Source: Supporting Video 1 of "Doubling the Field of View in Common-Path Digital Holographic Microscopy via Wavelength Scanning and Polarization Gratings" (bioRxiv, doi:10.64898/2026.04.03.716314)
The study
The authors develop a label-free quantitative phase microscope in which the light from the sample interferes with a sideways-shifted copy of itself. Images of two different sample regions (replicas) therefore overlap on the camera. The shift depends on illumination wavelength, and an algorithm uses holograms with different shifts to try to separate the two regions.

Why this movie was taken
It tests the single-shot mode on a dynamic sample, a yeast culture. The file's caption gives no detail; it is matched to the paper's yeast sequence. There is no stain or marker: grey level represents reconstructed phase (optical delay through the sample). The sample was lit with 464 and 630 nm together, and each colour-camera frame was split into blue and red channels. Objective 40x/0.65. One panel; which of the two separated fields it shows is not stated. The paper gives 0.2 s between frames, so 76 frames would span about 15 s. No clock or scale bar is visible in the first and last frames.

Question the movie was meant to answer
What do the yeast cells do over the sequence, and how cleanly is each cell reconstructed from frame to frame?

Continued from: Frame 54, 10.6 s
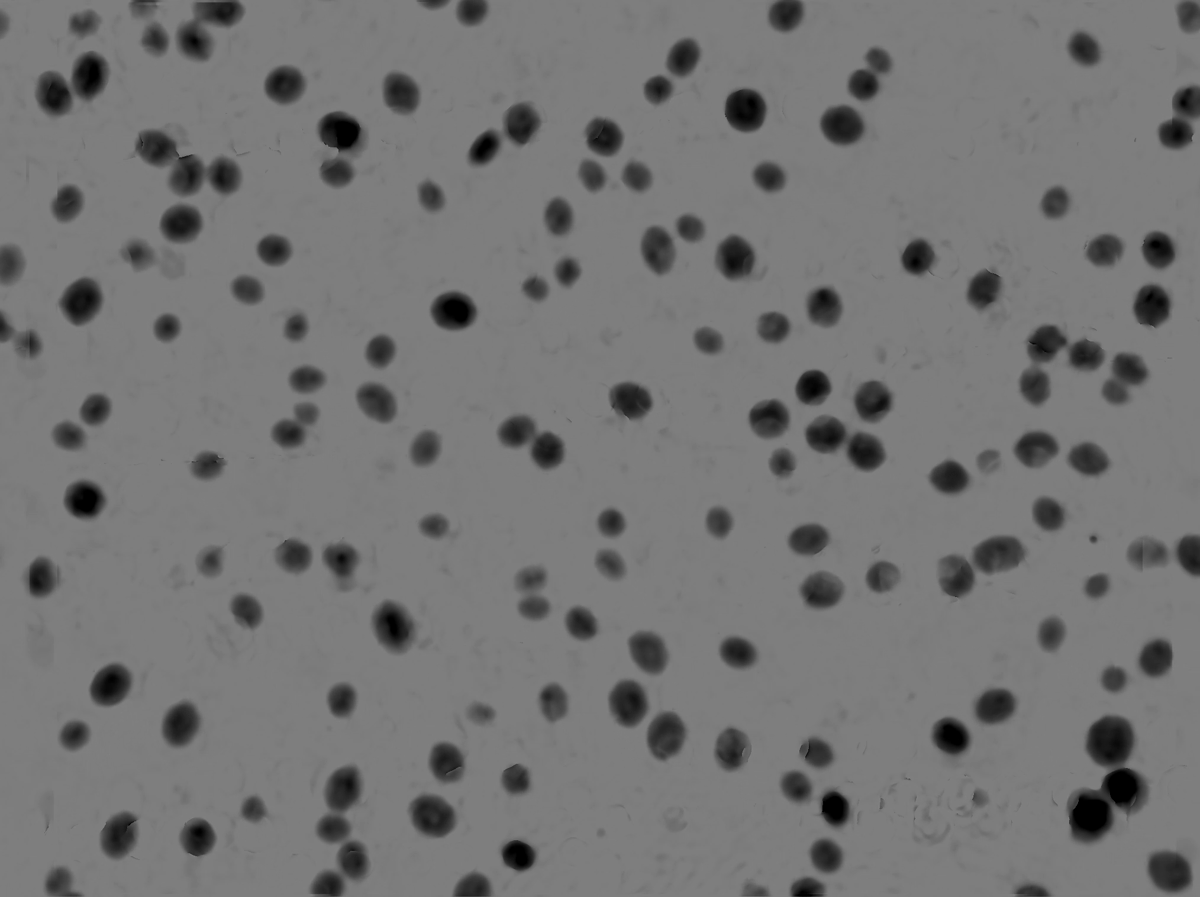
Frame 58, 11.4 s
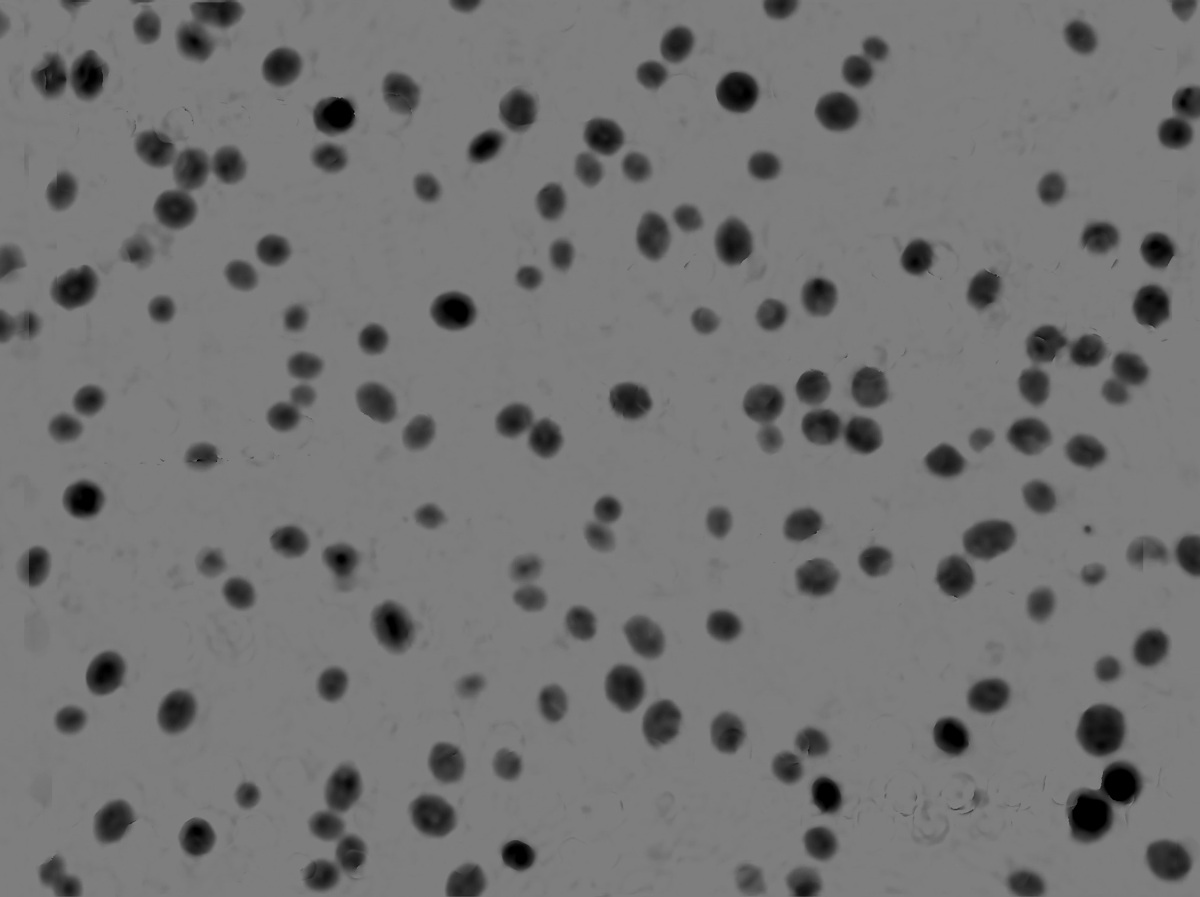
Shear flow still drives the yeast past the same stuck cells, and faster small cells are now closing up behind slower ones. In the close-up, a small pale cell moves nearly twice as far as the large drifter ahead and reaches its trailing edge. Near the centre, another moves about twice as far as its neighbour and newly touches it. Both produce mother-and-bud look-alikes by arrival. A large oval drifter slides past its stuck neighbour with almost constant spacing, probably wall against wall. At lower right, the big drifter separates from the near-black stack, which barely moves, suggesting the merged drifter has been slowed or caught.

At 10.8 s and again at 11.2 s, brief disc rows appear beside two different dense drifters, each gone 0.2 s later. The discs darken with distance from the source, suggesting replica-separation error accumulates at each shift. One cell in the close-up group fades by 11.2 s with its outline intact, more likely error than lost contents.

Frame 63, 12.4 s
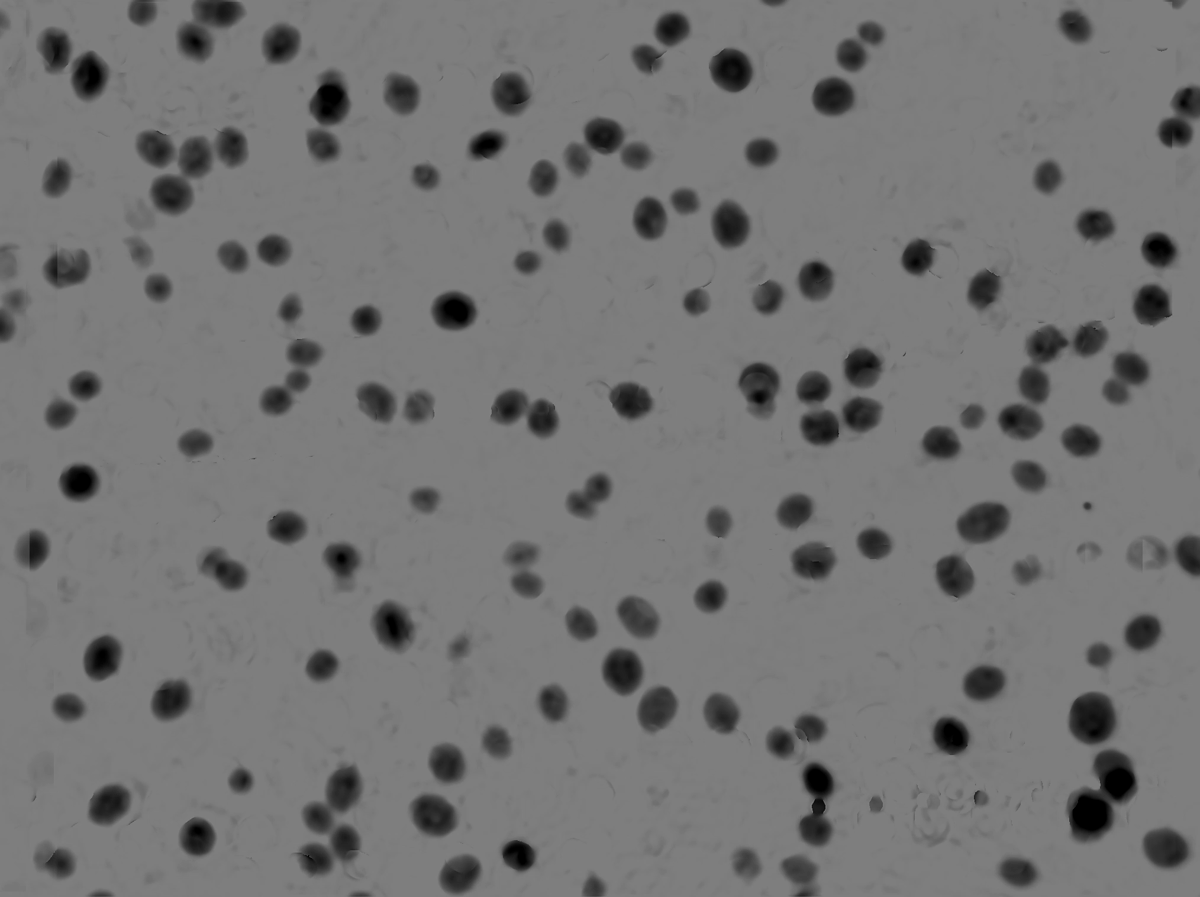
Shear flow keeps carrying the fast yeast over or under slower ones. In the close-up, the small pale cell caught behind a large drifter slides into its outline, having moved almost twice as far. A dark lens grows from about 12.0 s where their delays add, so the apparent mother and bud lie at different heights. At lower right, a paler cap emerges downstream of the near-black stack, so its drifter was still passing. At lower left, a drifter reaches a stuck pale cell, a new chance contact.

Arrest proves reversible: the dense cell at left, held since about 7.6 s, moves off again from about 11.4 s, so its hold was weak. In the close-up group, the reverse happens as a drifter fetches up directly behind a stuck cell and stops, probably blocked by its wall.

The faded close-up cell is dark again, supporting error over lost contents. At right, two small drifters pale and fragment level with a stuck, seamed pale cell, all three spaced roughly like the discs; separation error probably depends on position there. A compact dark "bud" at 12.4 s under a dense drifter lines up with its disc row, so it is probably another artefact.

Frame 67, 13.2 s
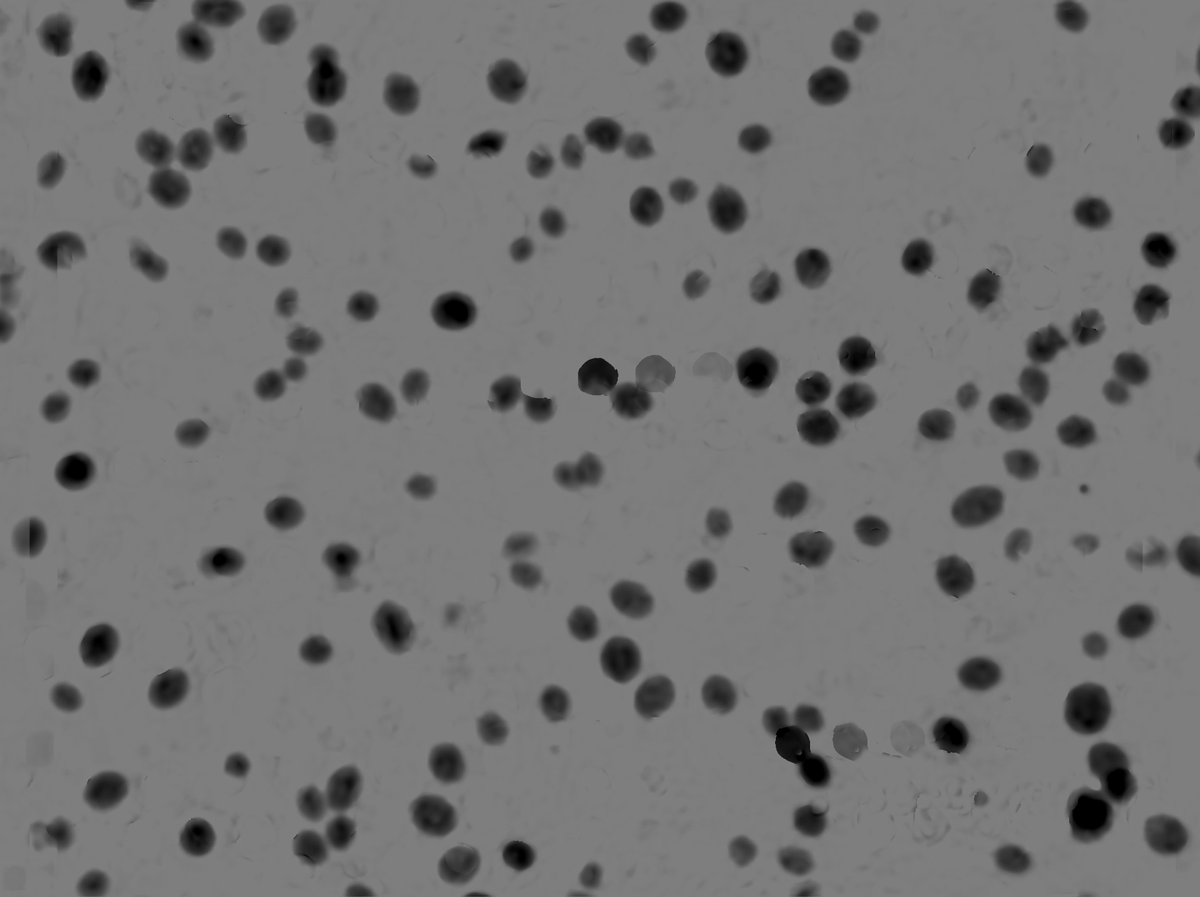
Shear flow drives the close-up's small pale cell fully over or under the large drifter, finishing the overlap that began around 12.0 s. The two dry masses now add into one dark-cored body by 13.2 s. Near the centre, a faster cell catches its slower neighbour side by side. At left, one of a touching pair slides into the other's outline, leaving a single oval with a dark core. The dense upper-left clump goes the other way: a small head now shows downstream. None of this is budding.

The merging pair gains a disc row at 12.8 s, supporting large total delay, not one cell's state, as the trigger. One step further along, a cell is left with a concave cut, probably error rather than damage. The dark "bud" was gone by 12.6 s. Its drifter becomes a ring at 13.0 s and is whole again by 13.2 s, against lysis. That ring's discs fade with distance, so my darkening rule is not general.

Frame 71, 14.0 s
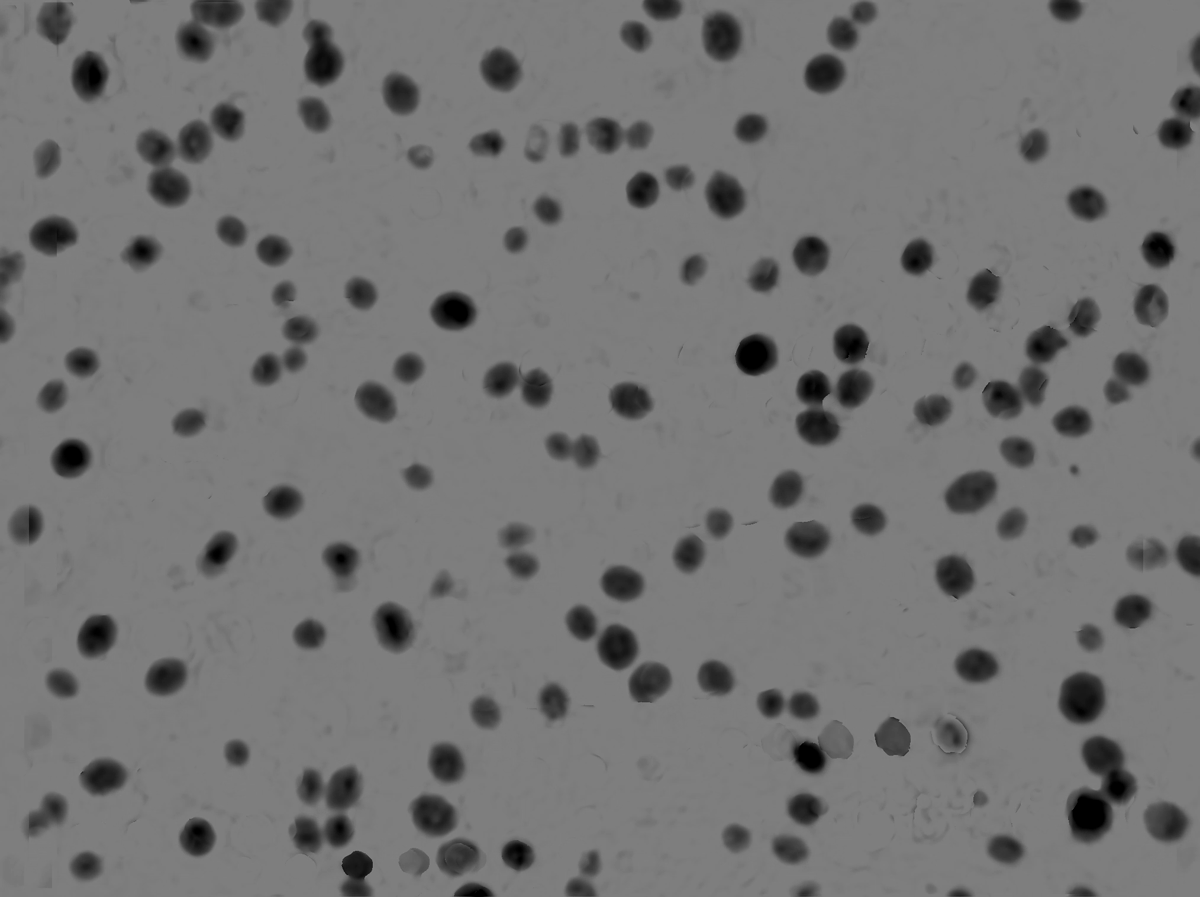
Shear flow continues to pass yeast over, under and around one another without visible growth. Near the centre, the faster member of a side-by-side pair overtakes its neighbour, so their contact was temporary. Right of centre, a cell moving about twice as far as many larger drifters closes on a small stuck one. At upper left, a slanted pale body becomes compact and dark-cored, probably as two cells stack.

The merged close-up pair stays very dark but loses its discs by 13.4 s, so large total delay may favour that error but is not sufficient. The cell with the concave cut is whole again, against damage. Two fragmented drifters at right also recover on leaving the stuck seamed cell's level, supporting position-dependent error. The dense cell stuck at lower right since about 4.0 s has discs that darken with distance while it looks whole; they vanish by 13.8 s, then fade with distance at 14.0 s as it becomes a ring. The gradient therefore probably reflects where the algorithm places the error, not the cell's state.

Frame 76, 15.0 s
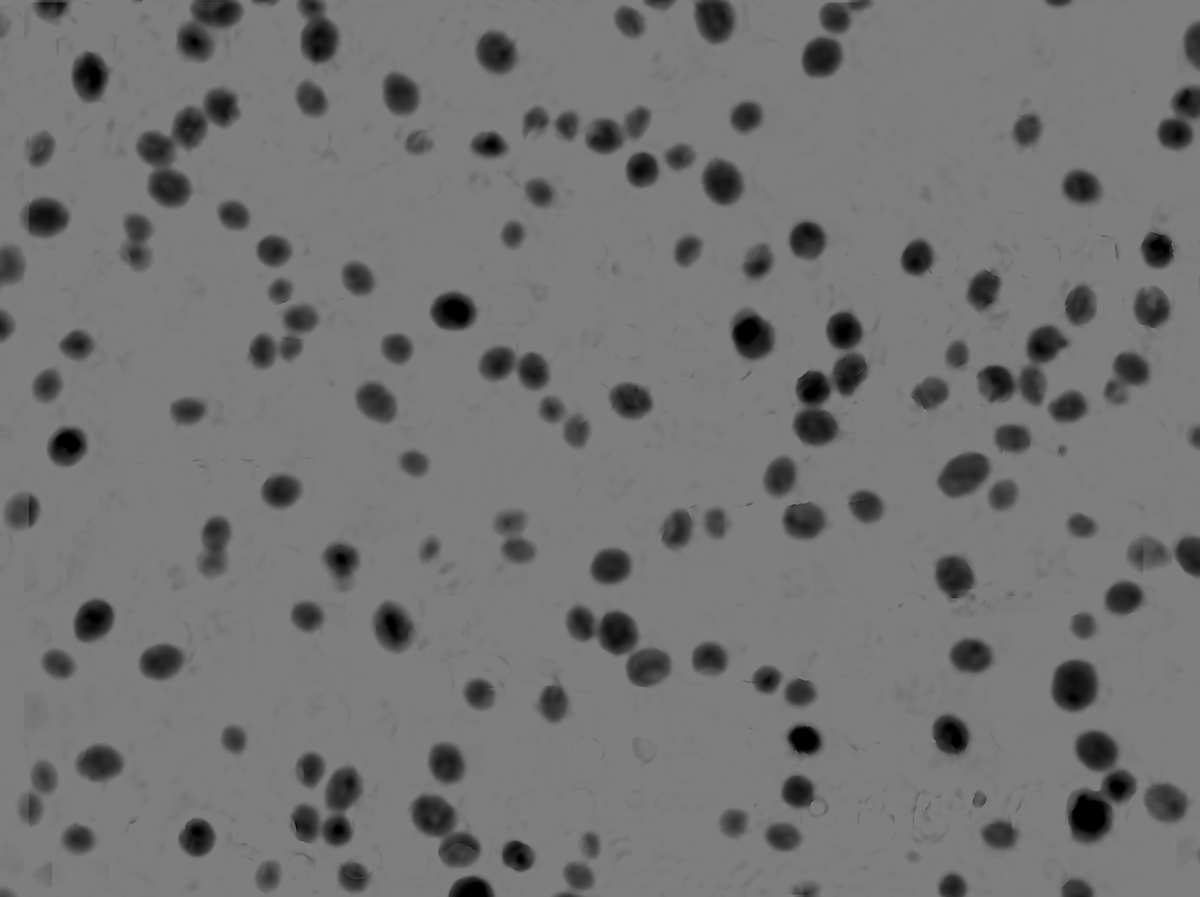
Shear flow now separates several stacked yeast, confirming that they were temporary overlaps. In the close-up's merged pair, the dark core shifts to the downstream side of the outline from about 14.4 s and a paler margin opens behind it. The small cell that entered from the trailing edge has therefore probably crossed its slower partner. At upper left, the compact dark-cored body opens into two paler cells, supporting my guess of stacking, and a dark oval at lower left does the same; in each, the upstream cell is a stuck one that a drifter has just crossed. In the side-by-side pair near the centre, the leader moves about 1.6 times as far as its neighbour.

The stream is now clearly slower: moving cells cover about 0.4 of a diameter per second, against about 0.65 at the start, and more of the cells in view are held. No growth is visible.

The right-hand disc row disappears between 14.2 and 14.4 s, and its ring, the stuck cell at lower right, becomes a dense, whole cell, again favouring reconstruction error over lysis. The other row flickers off, on and off by 14.6 s, far too erratic for cell physiology.

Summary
Yeast cannot swim, so a slow flow carries most of these cells the same way from 0.0 to 15.0 s while others stay anchored, probably on the glass. The flow is not steady: moving cells slow from about 0.65 to 0.4 of a cell diameter per second, and the share of cells standing still rises from about one in six to more than one in four, as about a dozen drifters stop one by one. Speeds also differ at any moment. The typical small cell keeps pace with the large ones, but roughly one small cell in six moves at least 1.4 times as fast and a few nearly twice as fast, probably because they ride higher in a sheared stream. Unequal speeds bring cells together, stack them and part them. Stacked cells add their optical delays, so overlaps darken and then pale again: one false bud appears by 3.8 s and is left behind by 4.6 s, a pair right of centre blackens around 6.2 s and opens by 8.2 s, and a small cell merges with a larger one by 13.2 s and has probably crossed it by 15.0 s. Cells at one height instead push each other aside, as at 2.2 and 9.0 s. I saw no budding, growth or convincing lysis, and 15 s is too short to test growth.

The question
The movie answers partly. What the cells do is clear: they drift ever more slowly, stop, overlap and separate (compare 0.0, 3.8, 7.4, 10.6 and 15.0 s). Reconstruction is good for many isolated cells, whose outlines persist, but not uniformly clean. Dense or stacked cells, drifting or stuck, intermittently become rings or gain rows of discs about 1.5 cell diameters apart (3.8, 5.4, 7.4, 14.0 s); some cells show seams, notches or cuts (9.8 and 13.2 s). Many recover within 0.2–0.6 s, although some disc rows last longer and a few seams persist, including in a stuck cell at right. Incomplete replica separation or phase-unwrapping error is likely, but without the raw holograms or a reference image I cannot assign each fault or judge absolute phase accuracy.

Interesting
First, drifters become anchored. A dense cell at upper left halts by about 2.4 s and an oval near the centre by 8.0 s; both hold to 15.0 s. Some glide to rest over one to three seconds, others stop within about 0.4 s. One dense cell at left stops near 7.6 s and moves off again after 11.4 s, so at least that hold was weak. I am sure of the arrests, unsure of the cause: adhesion, blocking by a neighbour, or settling onto the glass. In other work, cell-wall flocculin Flo10 was needed for budding yeast to stick to a charged electrode (PMC4629795). Compare coated glass, adhesin mutants and stronger flow.

Second, the slowing has two plausible causes: a weakening stream, or cells sinking into slower layers near the glass. Cells entering late are slow too, and a fast, very pale body also slows, which fits a weakening stream but does not exclude sinking. Track beads and measure height by refocusing.

Third, that pale body (3.8 and 7.4 s) moves about twice as far as many large cells. It may be a dead cell that has lost dry mass, but a replica ghost of a fast cell remains possible; confidence is low. Pair a viability dye with single-field imaging.

